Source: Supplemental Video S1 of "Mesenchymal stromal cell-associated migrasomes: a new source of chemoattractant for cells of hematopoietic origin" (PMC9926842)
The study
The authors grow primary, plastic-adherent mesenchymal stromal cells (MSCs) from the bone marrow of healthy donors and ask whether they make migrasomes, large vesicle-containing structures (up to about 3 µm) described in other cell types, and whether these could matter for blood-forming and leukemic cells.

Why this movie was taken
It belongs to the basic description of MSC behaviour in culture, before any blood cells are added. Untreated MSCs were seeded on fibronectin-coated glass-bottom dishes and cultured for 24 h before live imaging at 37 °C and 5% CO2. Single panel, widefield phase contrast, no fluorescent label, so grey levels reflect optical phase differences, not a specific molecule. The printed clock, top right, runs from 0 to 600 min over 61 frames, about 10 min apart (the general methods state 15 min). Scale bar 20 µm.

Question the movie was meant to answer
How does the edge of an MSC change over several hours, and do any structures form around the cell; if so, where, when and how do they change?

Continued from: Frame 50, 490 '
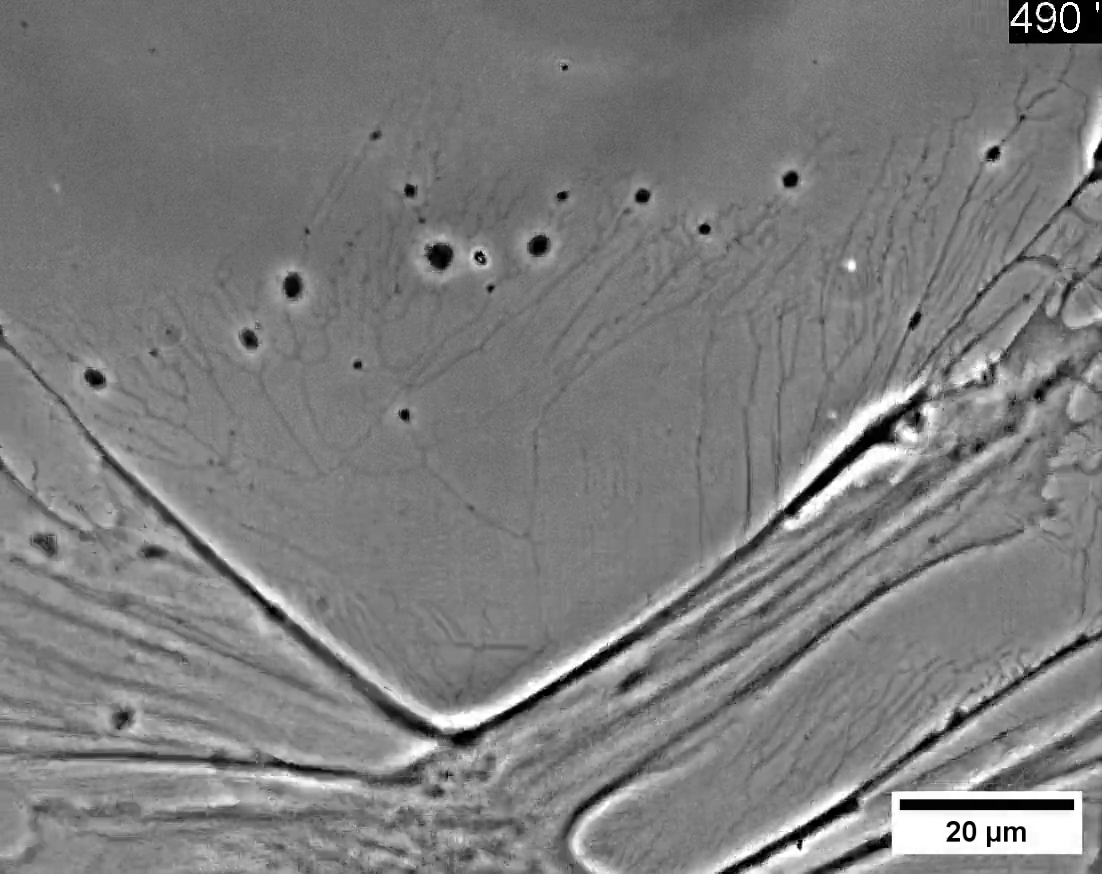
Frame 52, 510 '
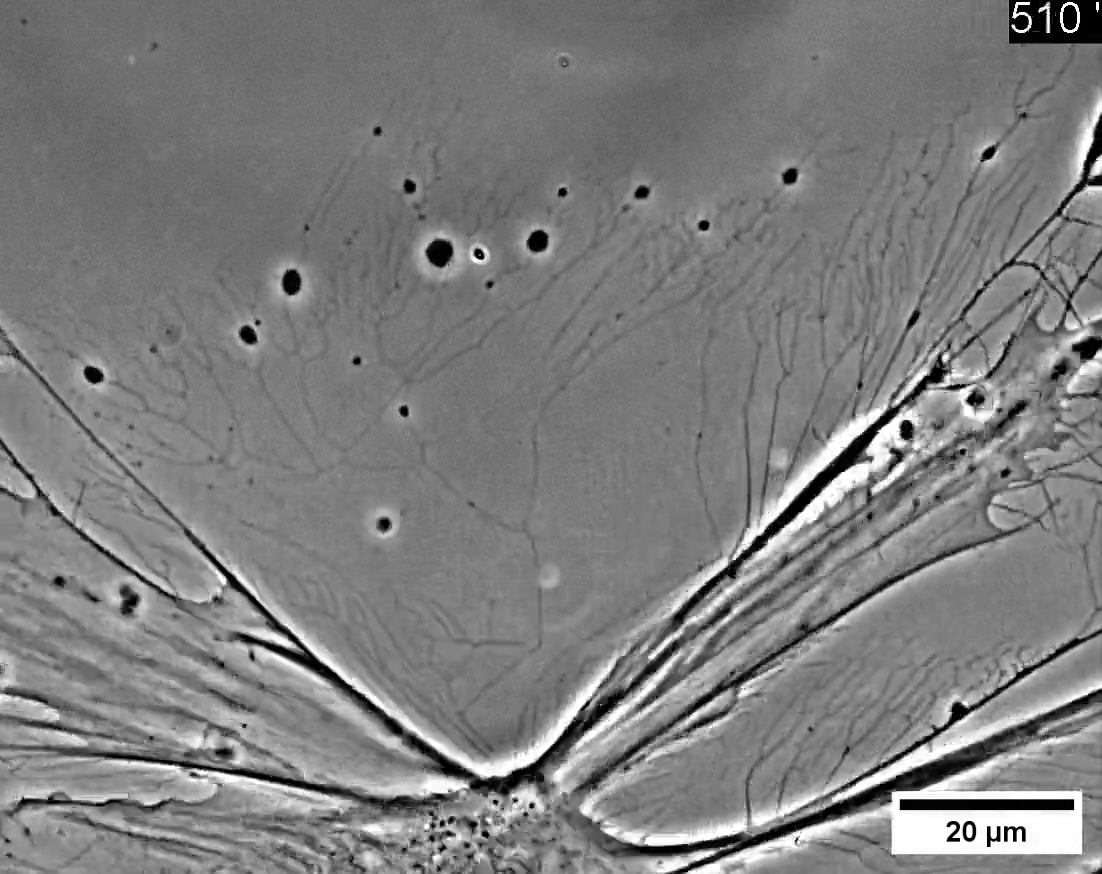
The cell is still hauling, and tension is now carving both arms of the V into narrower straps. The apex sinks about 5 µm, moves rightward mainly after 500 min, and blunts as fresh fibres appear beneath it. On the left, the slit behind the cable runs about 15 µm inward, faster in the second 10 min, reducing the cable's outer part to a thin cord. The right arm narrows at its root as the bay widens. The bay's lower cord has thinned, and a thicker cord now bounds the gap beyond it, so sheet is again becoming strip and fibre, probably as actomyosin overcomes weaker adhesions.

Sharper focus resolves the granules and shows the branched tether continuing toward the apex, so its apparent loss of contact around 450 min may have been partly optical.

Established vesicles stay put without clear growth, but the upper-right candidate has become spindle-shaped, perhaps stretched or drained. A haloed body appearing at 510 min, away from any visible fibre, is probably settled debris, since blurred particles drift nearby.

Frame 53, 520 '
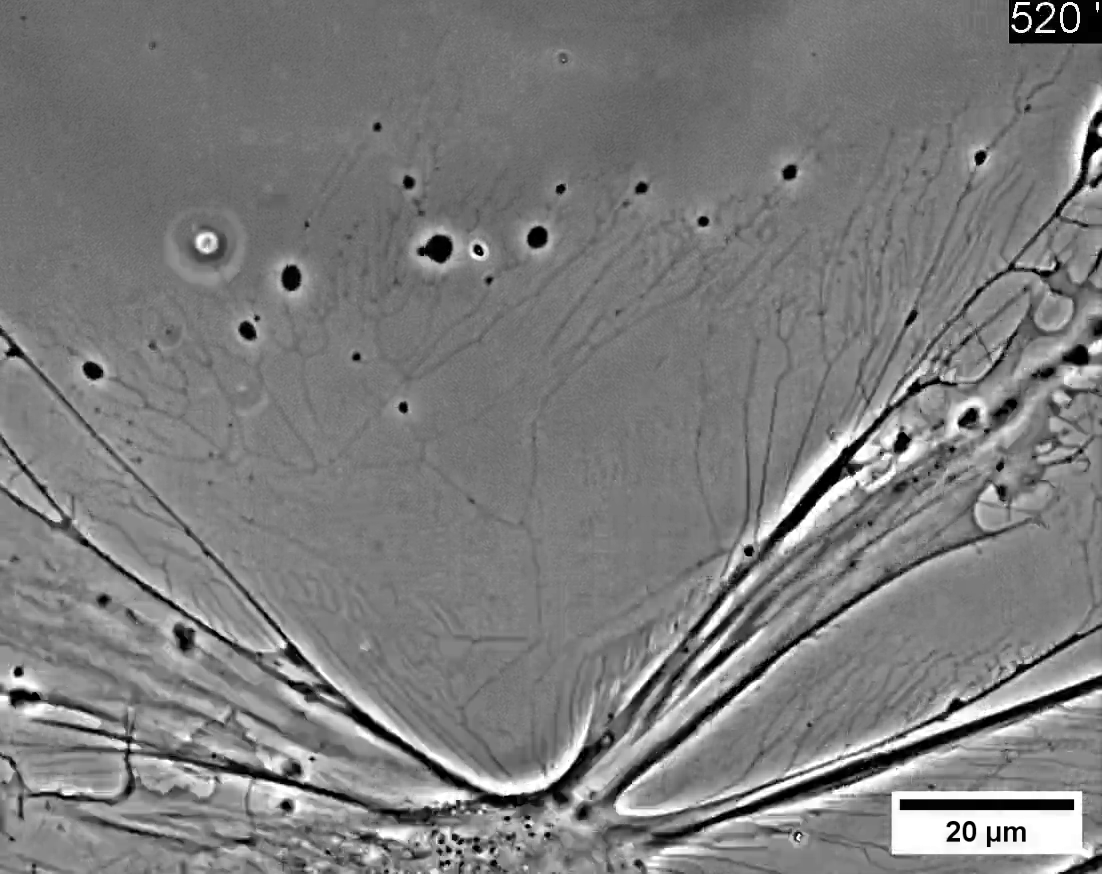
The cell is still hauling, and its load is gathering onto fewer, tighter straps. The apex sank only about 2 µm and broadened, while the lower right arm slid some 3–4 µm sideways and left a comb of fine fibres. On the left, the slit behind the cable ran another 10 µm inward, leaving more of the cable as thin cord. The right bay's lower cords swung upward and lie closer together, probably pulled taut.

Dark particles on the left lamella moved roughly 6–8 µm toward the body, consistent with rearward flow or bulk cytoplasmic drag.

The haloed body first seen at 510 min is gone, supporting debris. The upper-right spindle shifted about 1 µm along its tether and rounded up, so it was not permanently drained. Established vesicles stay put without clear growth. A small dark body now touches the largest, and another about 1 µm wide appears beside a tether base on the right arm; either could be swelling or debris.

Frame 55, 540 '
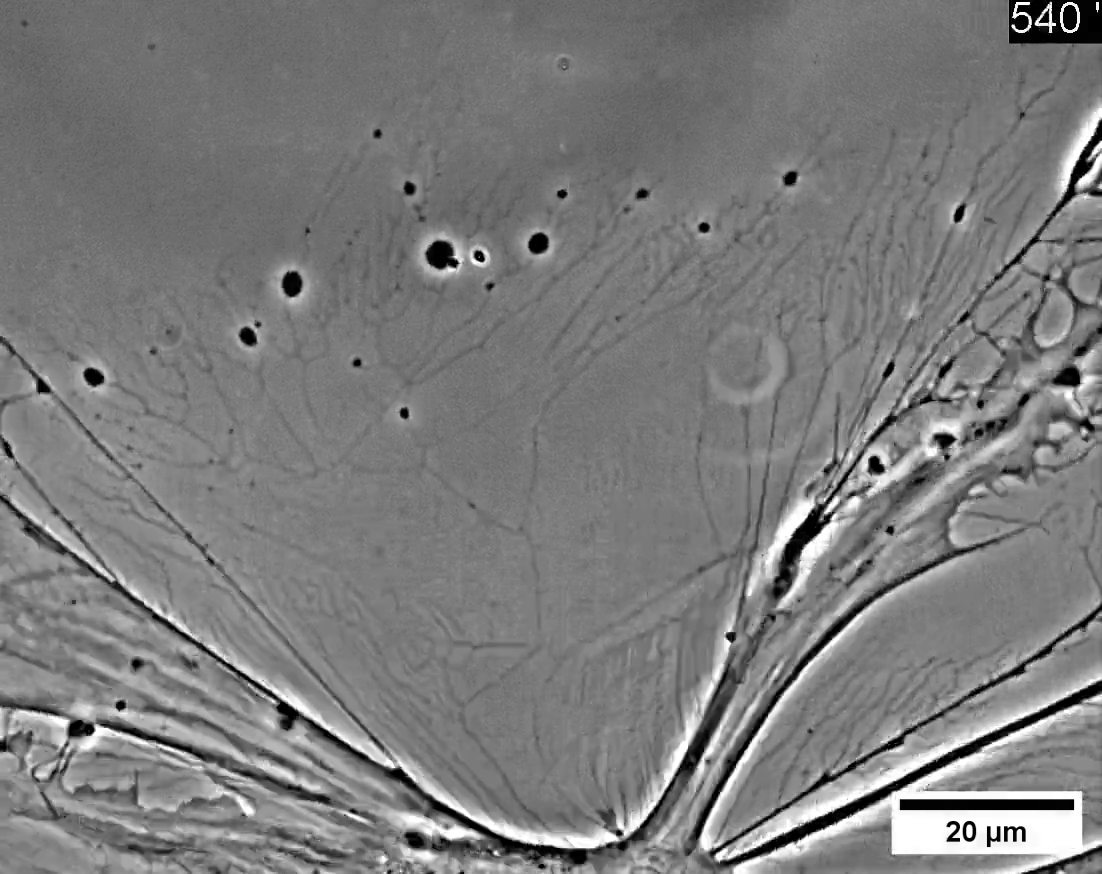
The cell is hauling harder, and material on both flanks is converging on the retreating body. The apex sinks about 6 µm, shifts rightward mainly after 530 min, and opens into a U; the granules beneath it have nearly left view. The right arm collapses into a narrow, bent strap whose inner edge slid roughly 7 µm and left a dense comb of fibres. Its thick outer cord bunched inward, suggesting that outer adhesions yielded. On the left, the slit ran another 15–18 µm, freeing the upper cable as a thin tether, while a dark particle moved inward about 14 µm.

The upper-right spindle and a second swelling on a nearby tether each slid about 6 µm toward the cell, so they are probably cytoplasm or membrane being reeled in, weakening the spindle as a migrasome. The dark body on the right arm travelled about 9 µm with the edge, so it is not substrate-fixed. The small body beside the largest vesicle now lies on its other side, favouring loose debris. Established vesicles neither move nor clearly grow, consistent with stable anchorage.

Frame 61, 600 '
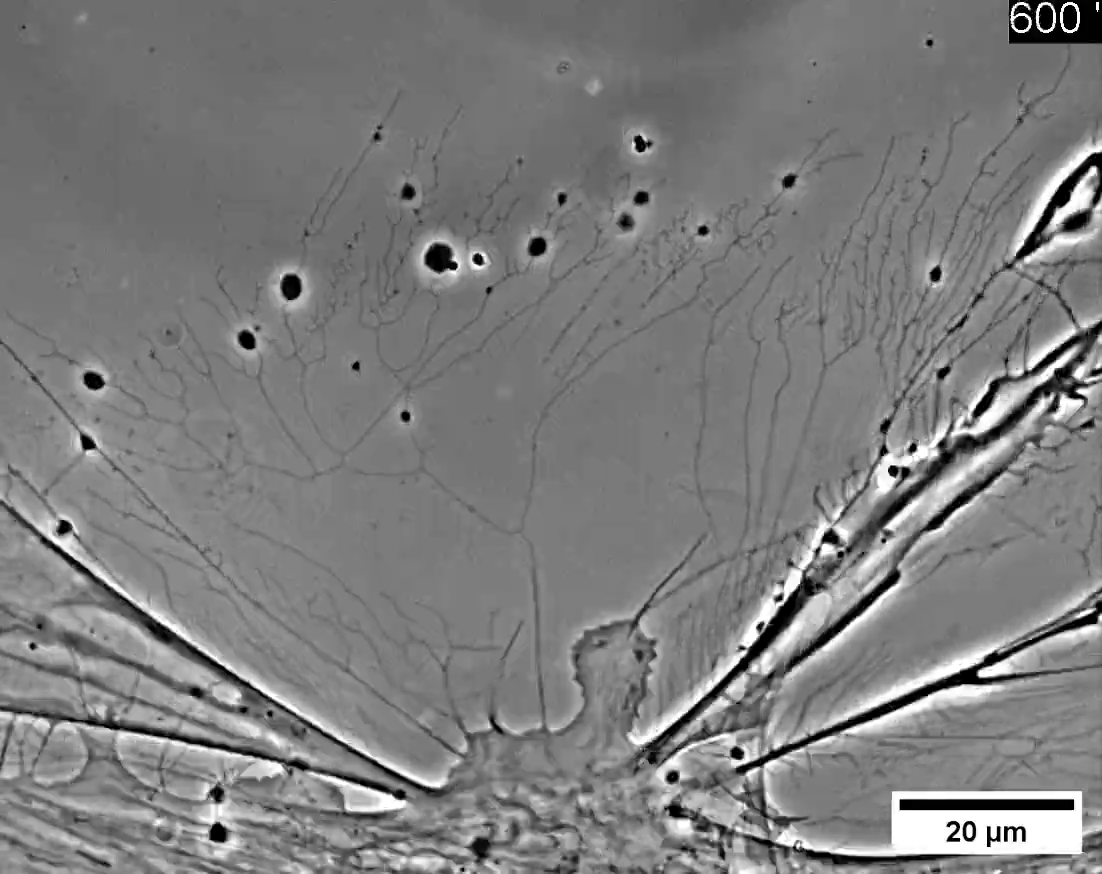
The cell's retreat has locally reversed, although its flanking cables still carry tension. The apex broadened and sank slightly until 560 min, then a small lamella emerged from the arc at 570 min and filled the trough by 590 min. In the final 10 min, a ruffled lobe shot out about 20 µm beside older fibres, presumably driven by actin assembly on fibronectin after the arc relaxed locally.

The right arm straightened as its inner web shrank to spikes and then a taut cable, while the cords beyond it merged. Dark bodies on both flanks slid roughly 7–11 µm along tethers toward the cell, favouring reeled-in cargo over substrate-anchored migrasomes.

The established vesicles outlast this reversal in place without clear growth, leaving an anchored, migrasome-like trail on retraction fibres. Sharper focus shows the branched tether reaching the margin, so its earlier fading was probably optical. Upper bodies appearing at 580 and 600 min may be debris, since particles were drifting nearby.

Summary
The stromal cell balances actin-driven spreading on fibronectin against contraction, probably by actomyosin. At 0 min its lamella is broad and crossed by probable stress fibres, and until about 50 min the edge collapses and respreads locally. From 70 to 170 min the upper lamella fails between its bundles. Sheet narrows to strips, cords and branched fibres, whose outer ends stay anchored while the granule-rich body draws back. Between 170 and 230 min, swellings at fibre tips and branch points round up into about seven vesicles, 1–2 µm wide; several keep growing until about 280 min, and more appear on the left of the network from 240 min.

The cell then alternates between hauling and relaxing. Its margin retreats until 200 min, stalls, retreats again from 230 to 260 min, respreads by 280 min, becomes a taut arc by 320 min, relaxes near 390 min and is taut again by 430 min. It sharpens into a V by 490 min, and a lamella refills the trough at 570–600 min. Flanking cables remain tense, and much of the fibre network persists. Overlapping neighbours may contribute to some margins.

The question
The movie partly answers it. Edge behaviour is clear: repeated local spreading and collapse, with net withdrawal of the upper flank that leaves retraction fibres (0, 90 and 260 min). Vesicles appear on these fibres mainly at 170–290 min, after the edge has passed, and many hold position to 600 min (260, 430 and 600 min). Place, timing and enlargement strongly favour migrasomes. Phase contrast cannot prove this, because it shows neither internal vesicles, membrane continuity nor markers, and debris drifts through the field. The small ring is not one of them: it was distinct beneath intact lamella at 0 min and stayed about 1 µm wide throughout, so it is probably a mark on the glass.

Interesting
1. Vesicles on one network have different fates. The largest widens from about 1 µm at 180 min to 2.4 µm at 260 min, 2.9 µm at 430 min and 3.2 µm near 590 min, and its left neighbour reaches 2.5 µm, while the glass mark stays constant. Two others shrink abruptly together between 290 and 300 min, and one is gone by 330 min. Another shrinks slowly. In rat kidney cells, swellings that gain tetraspanin-4 persist and others shrink back (PMC9950420); leakage or rupture could explain the abrupt losses. Confidence in the size changes is good, in their cause low. Test: fixed-focus imaging with tetraspanin-4 and a soluble cytoplasmic reporter.

2. Vesicles concentrate on the older, outer network, while the inner comb drawn out from 250 min stays largely bare at 600 min. In other cells, local PI(4,5)P2 and integrin α5 mark formation sites (PMC10397319), and α5 favours migrasomes on fibronectin (PMC5674152), so outer adhesions may be better primed. The pattern is clear, its cause a guess. Test: image integrin α5 and PI(4,5)P2 during retraction.

3. Some swellings slide along tethers toward the cell (540–600 min), suggesting that membrane or cytoplasm is recovered rather than shed. Confidence is moderate, since attached debris could move similarly, and small membrane puncta also travel along fibres before coalescing into swellings in other cells (PMC9950420). Test: membrane labelling, with myosin II inhibition or laser cutting of tethers.

